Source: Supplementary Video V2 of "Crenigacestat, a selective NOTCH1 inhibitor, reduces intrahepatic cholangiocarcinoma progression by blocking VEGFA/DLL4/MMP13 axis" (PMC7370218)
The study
The authors test LY3039478 (Crenigacestat), a γ-secretase inhibitor that blocks release of the active NOTCH1 fragment, in intrahepatic cholangiocarcinoma cell lines and patient-derived tumours grown in mice, and ask whether it also acts on blood vessel formation.

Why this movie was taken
It is one of four films of an in vitro angiogenesis assay. Human umbilical vein endothelial cells (HUVECs, 14,000 per well) were seeded in Matrigel and filmed in inverted bright field with a ×4 magnification at 37 °C and 5% CO2; no fluorescent marker is used. The methods list four conditions: DMSO control, LY3039478, recombinant MMP13 (50 ng/ml), and LY3039478 plus MMP13. The file does not say which condition this is; if the videos follow that order, it would be LY3039478 alone (1 µM in the figure), but this is unsure. Single panel, 61 frames. The methods give 10 h of time lapse; the frame interval is not stated and there is no printed clock or scale bar.

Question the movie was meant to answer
How do the endothelial cells move and arrange themselves over time in this condition, and does the arrangement last?

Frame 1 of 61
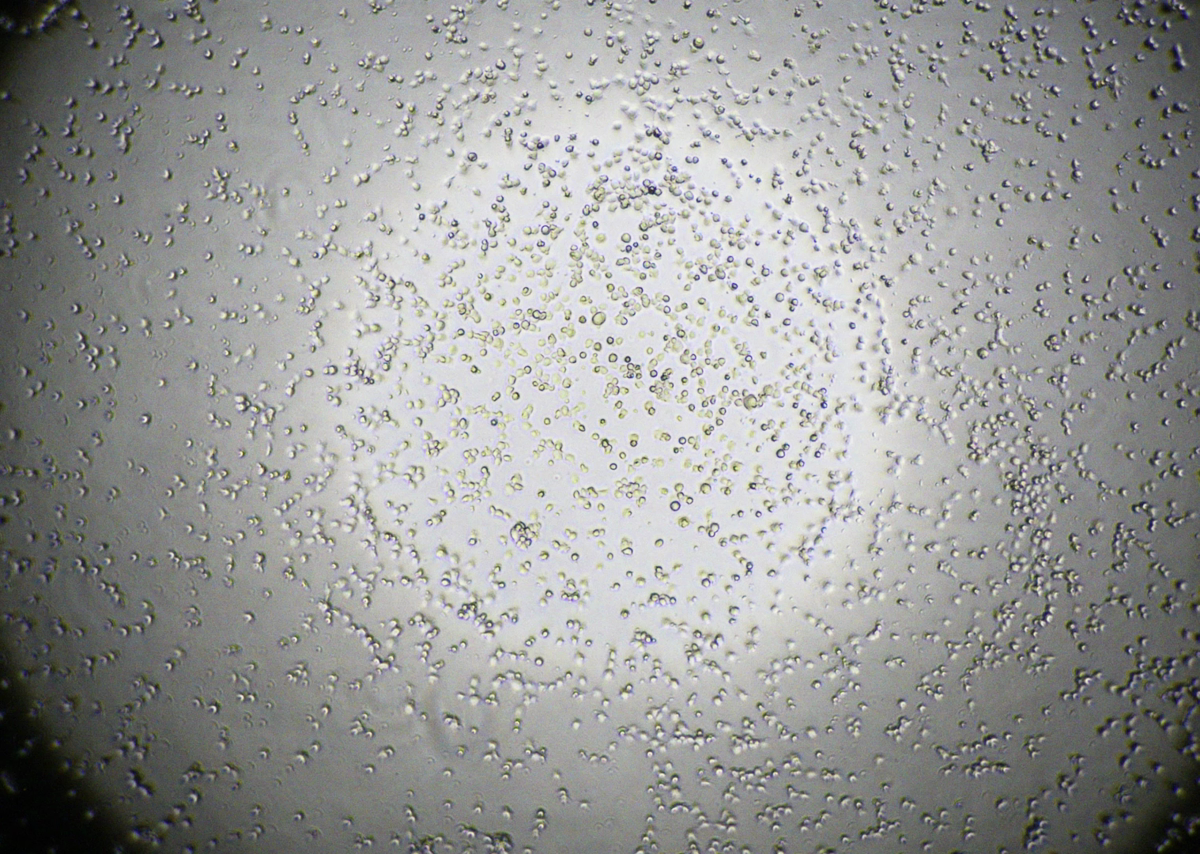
The endothelial cells here are HUVECs freshly settled on or in Matrigel, a basement membrane gel rich in laminin and collagen IV. In such gels, HUVECs normally attach through integrins, spread, pull on the matrix with actomyosin and crawl along the lines of tension until they meet. VE-cadherin contacts then join them into cords that enclose cell-free meshes, a network that commonly forms within hours and later thins or collapses into clumps. Little proliferation is needed; the cells mainly rearrange. Notch signalling tunes this behaviour: Dll4 on one cell activates Notch in its neighbour and restrains sprouting, so a γ-secretase inhibitor could alter motility, branching or cord stability. MMP13, a collagenase, could loosen matrix and help cells move. The film asks whether cords form and last, though which treatment this well received is uncertain.

At this point the cells have not built a network. Most are still round and separate, with sharp refractile outlines, as expected soon after seeding. Some already touch in small clusters and short rows, and a few toward the periphery look slightly angular or pointed, perhaps beginning to spread. These groupings probably reflect uneven settling, since a single frame cannot show migration. Roundness alone is no sign of drug injury here.

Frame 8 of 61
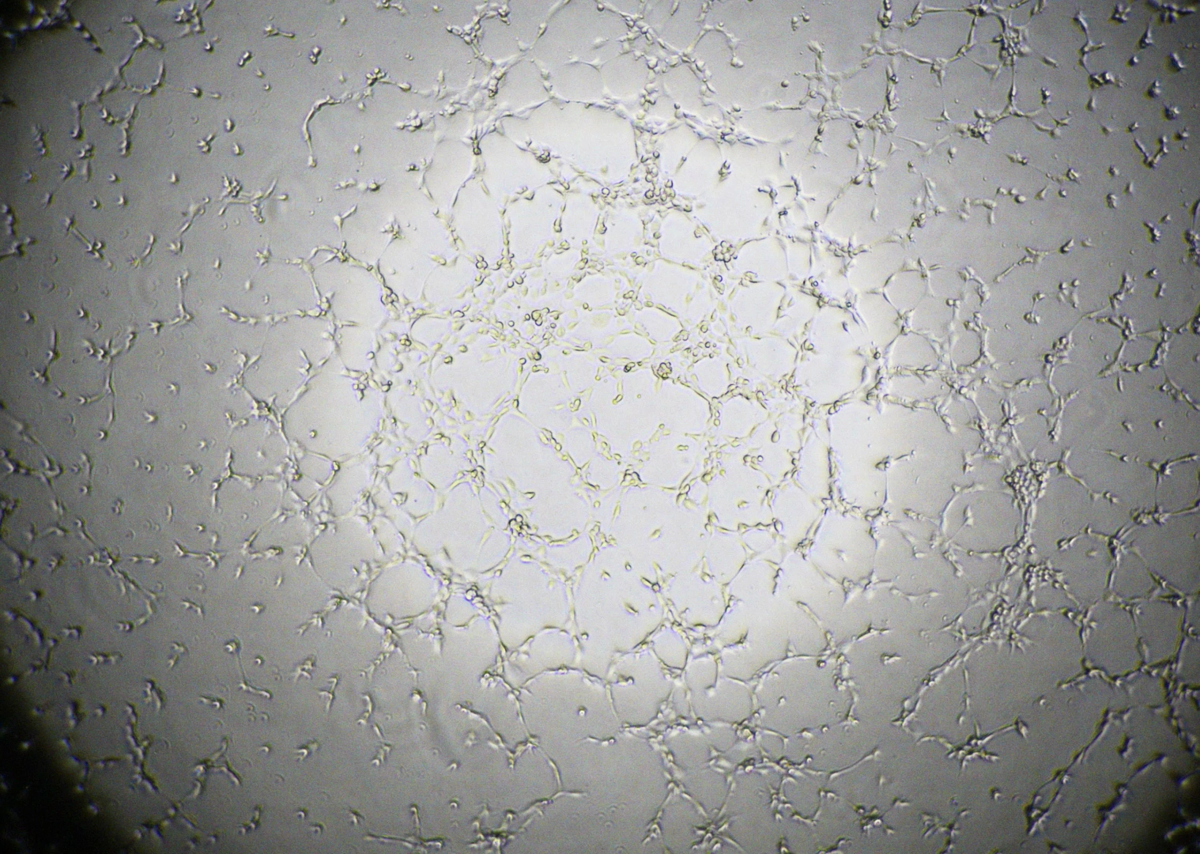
The HUVECs have switched from settling to network assembly: they have attached, elongated and linked end to end into branching cords that enclose cell-free meshes. Most stayed round for the first few frames; by frame 5 many had become spindle-shaped and begun to align, and the cords then sharpened as cells gathered into them and the spaces between emptied. If the 61 frames span the full 10 h, this took little more than an hour, too fast for division to matter, so existing cells are rearranging, probably by integrin adhesion and actomyosin pulling on the gel.

Starting density guides the pattern. Crowded groups persist as clumped junctions with cords radiating from them, whereas sparsely seeded areas hold short chains and isolated cells, probably too far apart to sense each other's pull. The network is still incomplete, with many open ends. Whatever the treatment, it has not blocked spreading or early cord formation; without the control, speed cannot be judged.

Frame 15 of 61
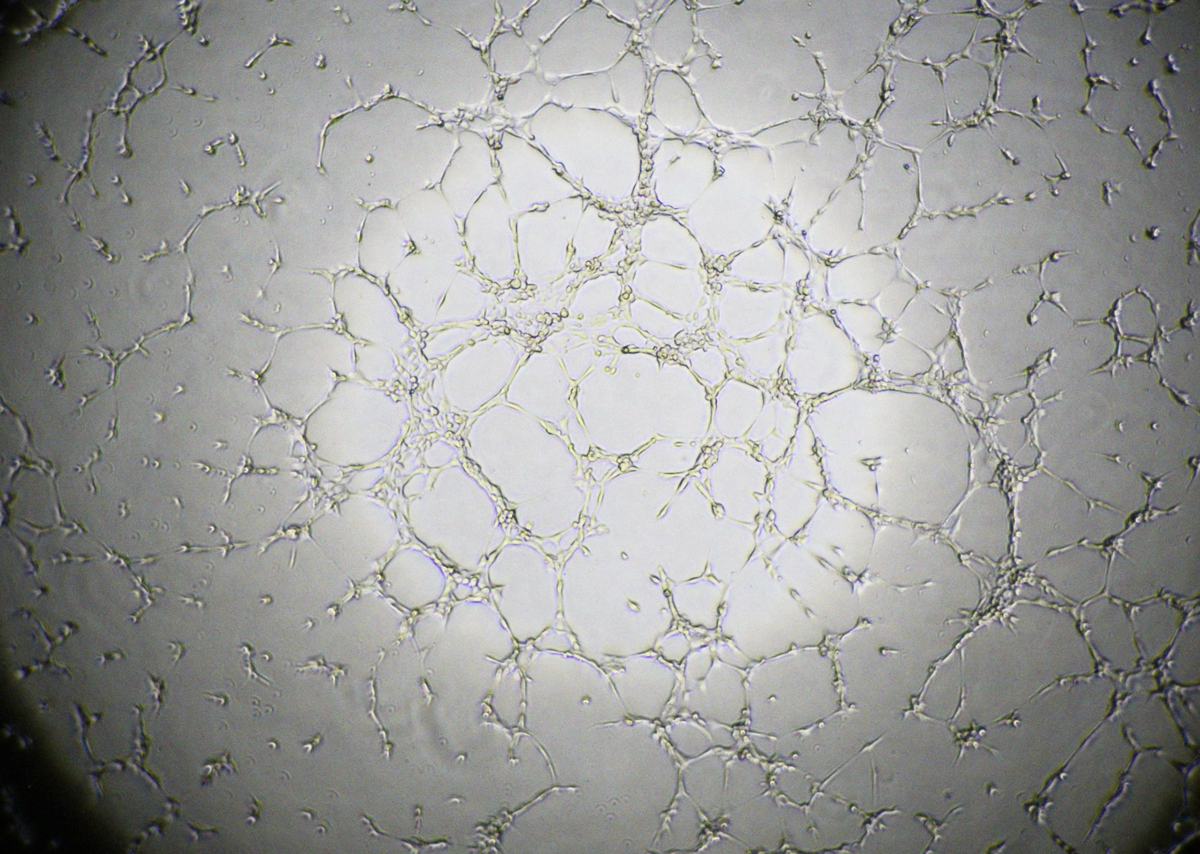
The HUVECs have consolidated their loose chains into a largely continuous network across the denser middle of the well. Elongated cells that lay scattered inside the meshes at frame 8 have mostly joined the surrounding cords, so isolated pieces become fewer while the meshes become emptier and more completely enclosed rather than fewer. Untreated endothelial networks also gain enclosed spaces in this phase, before coarsening begins (PMC12074657). Most of the sorting is done by frame 13; the next two frames mainly refine it. Such gathering probably combines crawling with the pull cells exert on each other, directly or through the gel. Several cords are now straight or smoothly bowed between junctions, which suggests tension held by actomyosin and cell-cell contacts, though bright field shows neither force nor VE-cadherin.

Clusters of rounded cells persist at many junctions and probably act as anchors. Toward the sparse periphery, open-ended chains and single cells remain, supporting the idea that density limits connection. If this well received LY3039478, the drug has not prevented mesh closure; whether it weakens the network's persistence is still open. Bare cords also do not prove that lumens have formed.

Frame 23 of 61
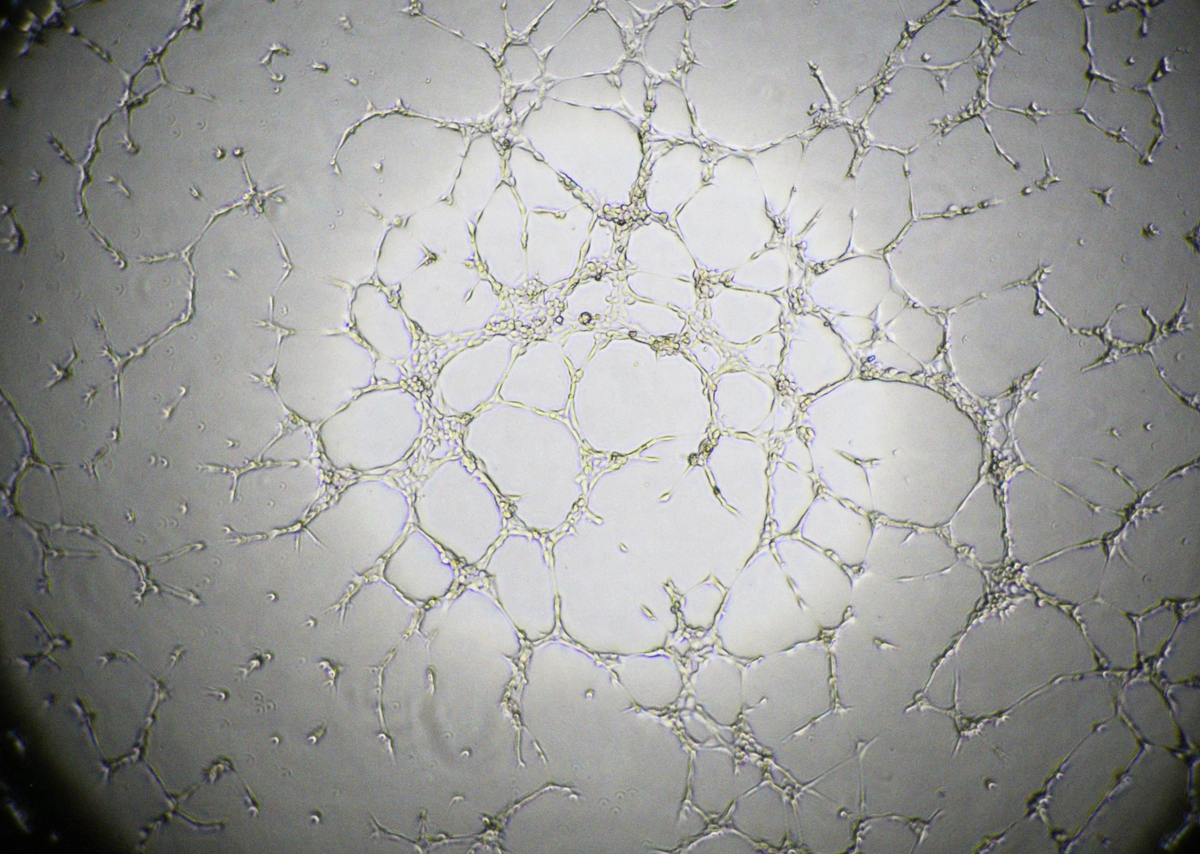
The HUVEC network has moved from assembly to remodelling: overall it persists, while individual connections are made and lost. In the dense middle, a chain that ended openly at frame 15 meets its neighbours in a three-way junction by about frames 19 to 20, splitting one large mesh and enclosing the central one more completely. Two slender parallel bridges run between that mesh and the cluster to its right, and they behave differently. The lower one fails abruptly between frames 21 and 22: its cells pull away to either side and the cluster it left becomes compact and dark. The upper one only thins, its cell bodies drawing toward one end while a fine thread still spans the gap. A tug of war probably explains both: well-populated cords hold, and links one or two cells wide fail at their contacts or their grip on the gel.

Some small loops toward the edge have opened or collapsed into clumps or single cords, perhaps because few cells share the load. A dark, round cell that stands out beside a central cluster by frame 22 may be detaching, dying or dividing. Local breaks alone do not indicate Notch inhibition, since untreated networks also coarsen as meshes merge and small ones close (PMC12074657).

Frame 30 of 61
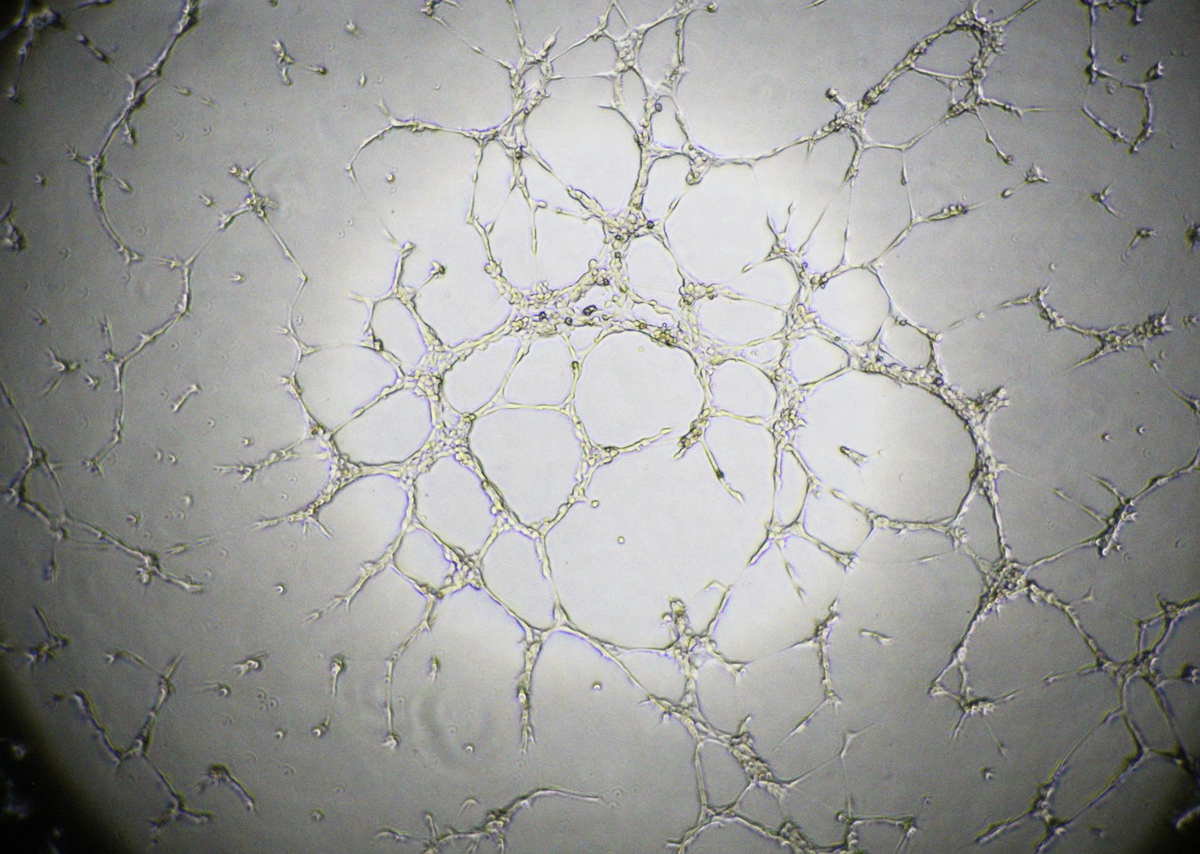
The HUVEC network is now coarsening: its main cords hold, while small meshes between them disappear. At the upper edge of the dense middle, the space that held the dark round cell narrows to a slit as its borders draw together and crowd toward a single band; it is not yet closed at frame 30. Near the right-hand large mesh, fine bridges disappear from about frame 25 onward, leaving fewer, rounder spaces beside a thickened cord. At the upper left, the slender bridge to the left flank parts near frame 27, and its two ends draw back to their own sides. Continued contraction probably recruits cells from weak links into stronger ones, thinning the network without much cell loss.

Large central meshes barely change, so their cords probably pull in near balance. Beside the central mesh, the free end creeps along its fine thread toward the facing cluster but has not reached it, and an isolated branched cell shortens its processes, perhaps having found no partner.

The dark cell now looks elongated or paired, but no spread daughters are visible, so division remains unproven. More dark rounded cells dot the cords, possibly detaching or dying. The network still lasts; these changes do not identify the treatment.

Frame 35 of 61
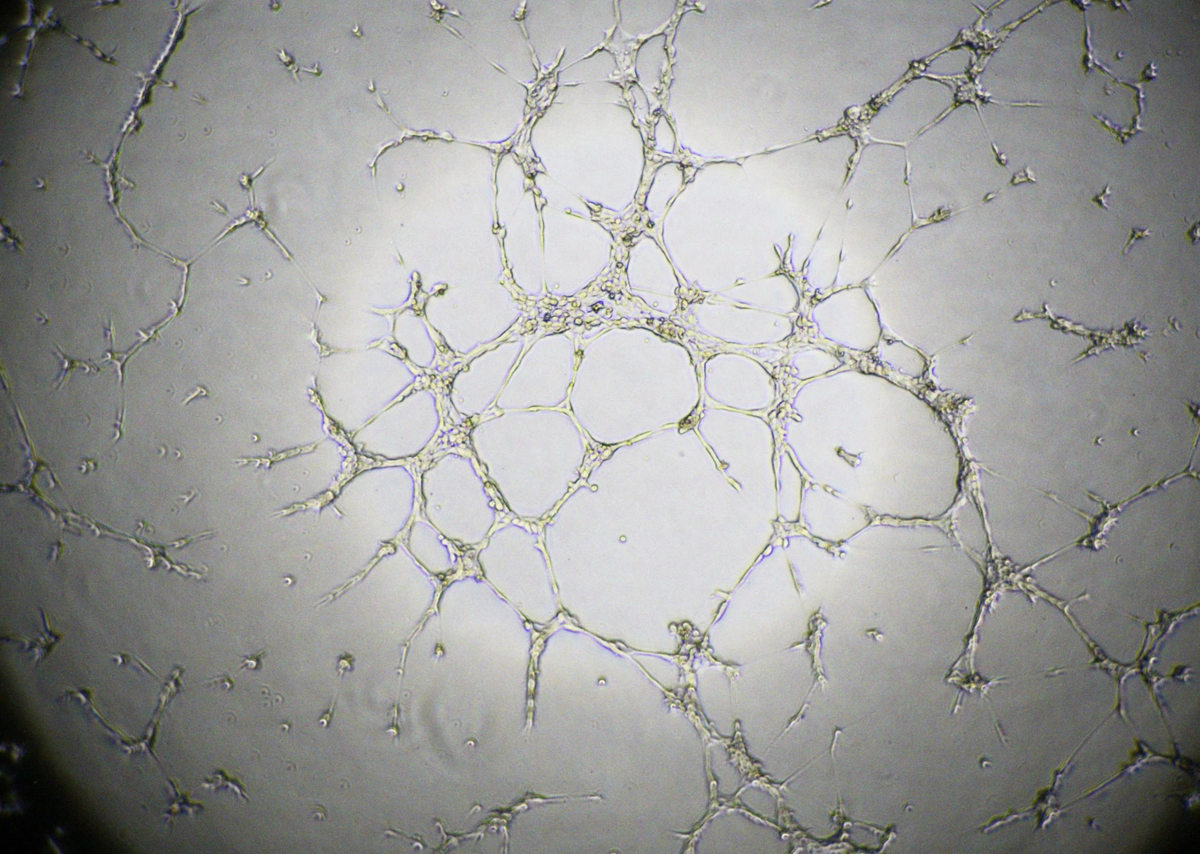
The HUVEC network is contracting as a whole, and that pull both closes connections and breaks them. Beside the central mesh, the free end and the facing cell cluster, nearly touching at frame 30, join by about frame 32 into a continuous cord that straightens by frame 35. A fine thread had spanned this gap, so the cells probably travelled along an existing track and then renewed their bond, perhaps through cadherin contacts.

Elsewhere the margin strains. On the left, the slender chain leading to the outer branch parts from the flank cluster near frame 32 but stays tied to the core by a second, fine strand, while two outer cord fragments join each other by about frame 34. On the right, an outlying cluster shortens into an island. The left and right flanks both draw inward, each by roughly a cell length or two, while distant outer cells hardly move, which favours real contraction over stage drift; nearby loose cells shift slightly, so the gel itself may be deforming.

Cells crowd further into the upper central band, where dark cells remain of uncertain fate, and small loops at the top merge into thicker cords. The main core lasts, but it is becoming more compact and less connected to its surroundings.

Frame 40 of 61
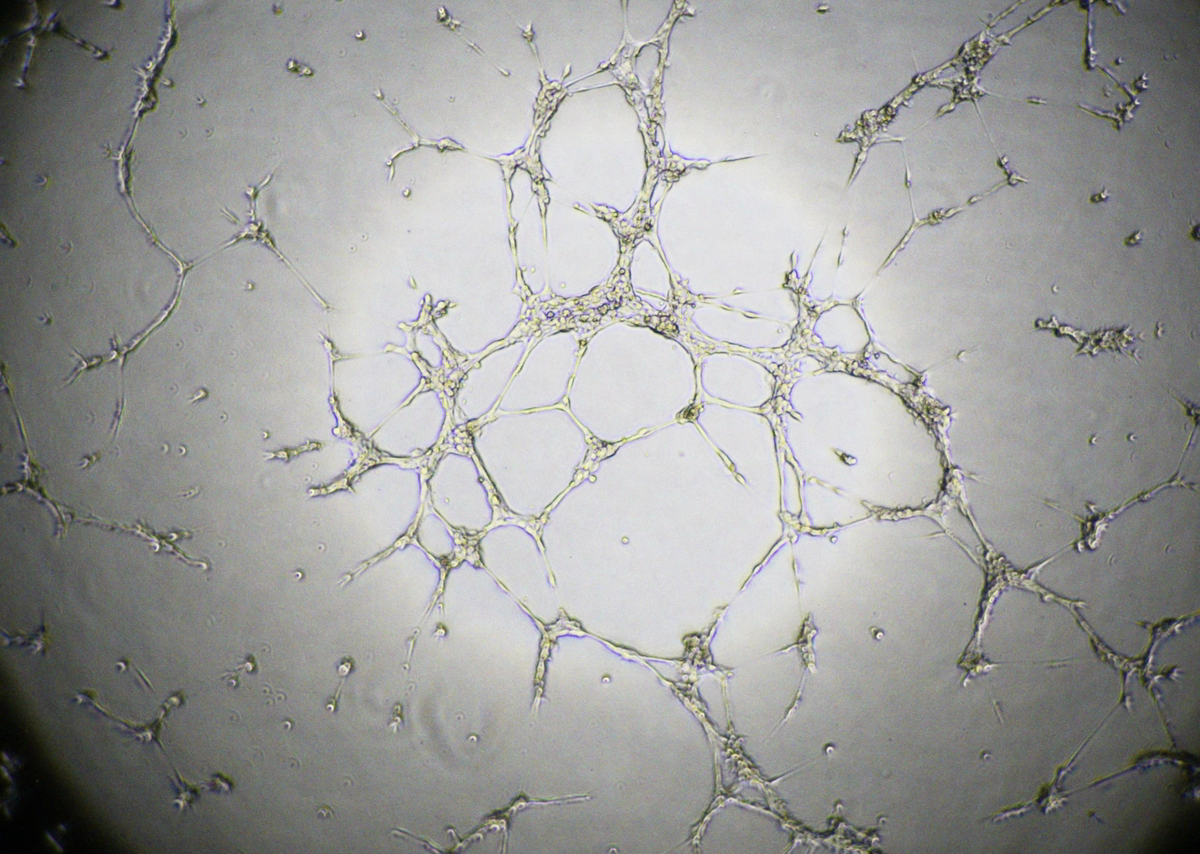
Loss of connections now outpaces gain in the HUVEC network, as contraction overloads its thinnest ties. The long bridge from the upper central cord to the upper-right branch thins and parts around frames 37 to 38. One side keeps a pointed free end, while the other draws back into a blunt, crowded cluster; such retraction suggests the bridge was under tension. Fine strands nearby also fragment, leaving little to join that branch to the core.

Breakage has reached the interior too: one of the two cords running from the lower-left cells to the bottom junction fails at about frame 37, opening the lower-left mesh between them into the largest gap. Its free end has not reconnected by frame 40, but the parallel cord still holds.

On the left margin, inward pull brings neighbours together: the chain and the flank cluster that had parted rejoin by about frame 36, closing a small loop. The outer branch beyond them then separates by frame 38, and a faint strand reaches across that gap by frame 40.

Both flanks keep moving inward, and the cord joined near frame 32 holds. The well-populated cords therefore last while sparse ones fail, probably through lost cell contacts or matrix grip. This pattern alone cannot be assigned to Notch inhibition.

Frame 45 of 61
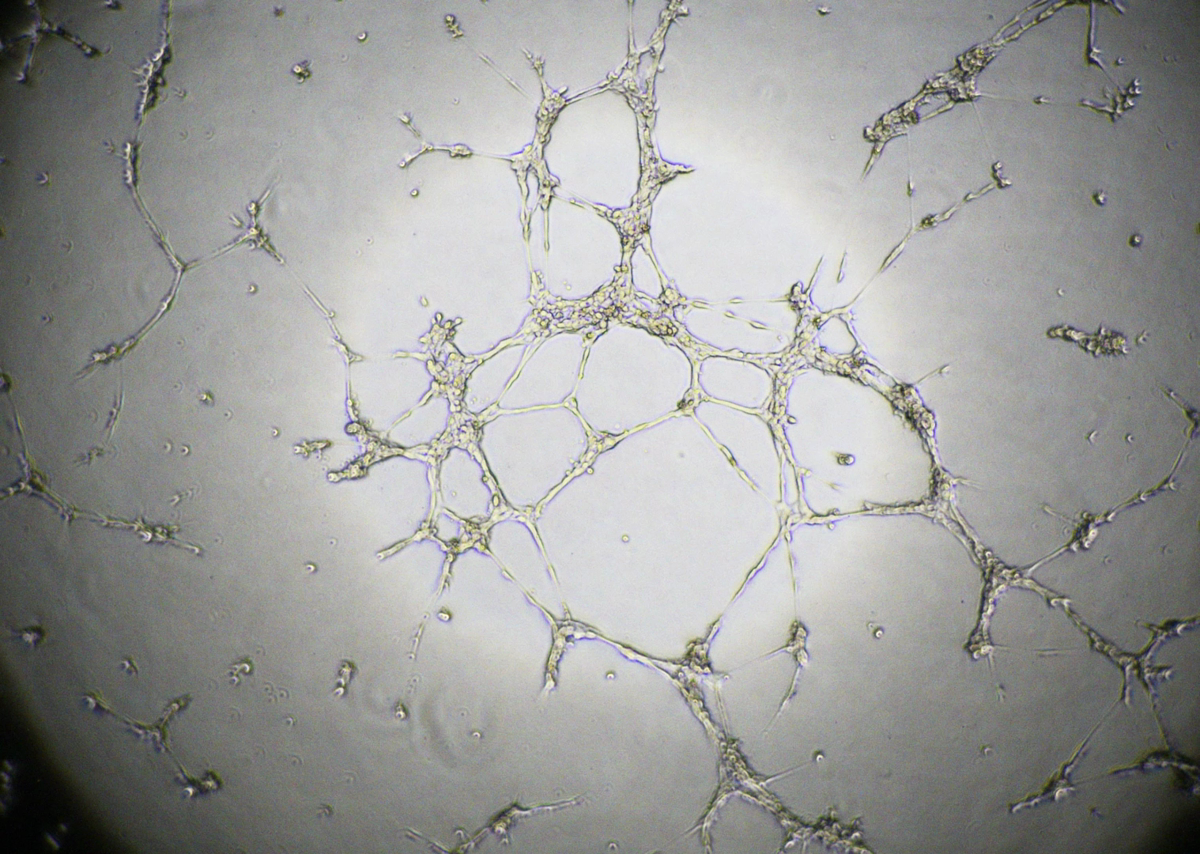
The HUVEC network is repairing some of its lost connections while contraction continues, so cells that lose their partners can still reach for new ones. From about frame 42, a fine process from the free end in the largest gap spans to the right-hand junction, although the cell bodies stop well short of it. At the lower left, the broken cord lengthens and the bottom junction sends up a spike toward it, so the two nearly meet by frame 45. Those junctions move little, so protrusion or crawling, probably guided by aligned matrix or an earlier thread, explains these approaches better than inward pull. The outer left branch also rejoins the network. In contrast, the parallel lower-left cord stretches: two of its cells draw apart near frame 43 and stay joined by a thin strand.

Unsupported processes behave differently: the long upper-right spike shortens to a stub, and the severed branch keeps drawing back. A small right-hand loop narrows, while the lower border of its neighbouring mesh straightens into a continuous cord. The new links are thin, so their durability is unproven.

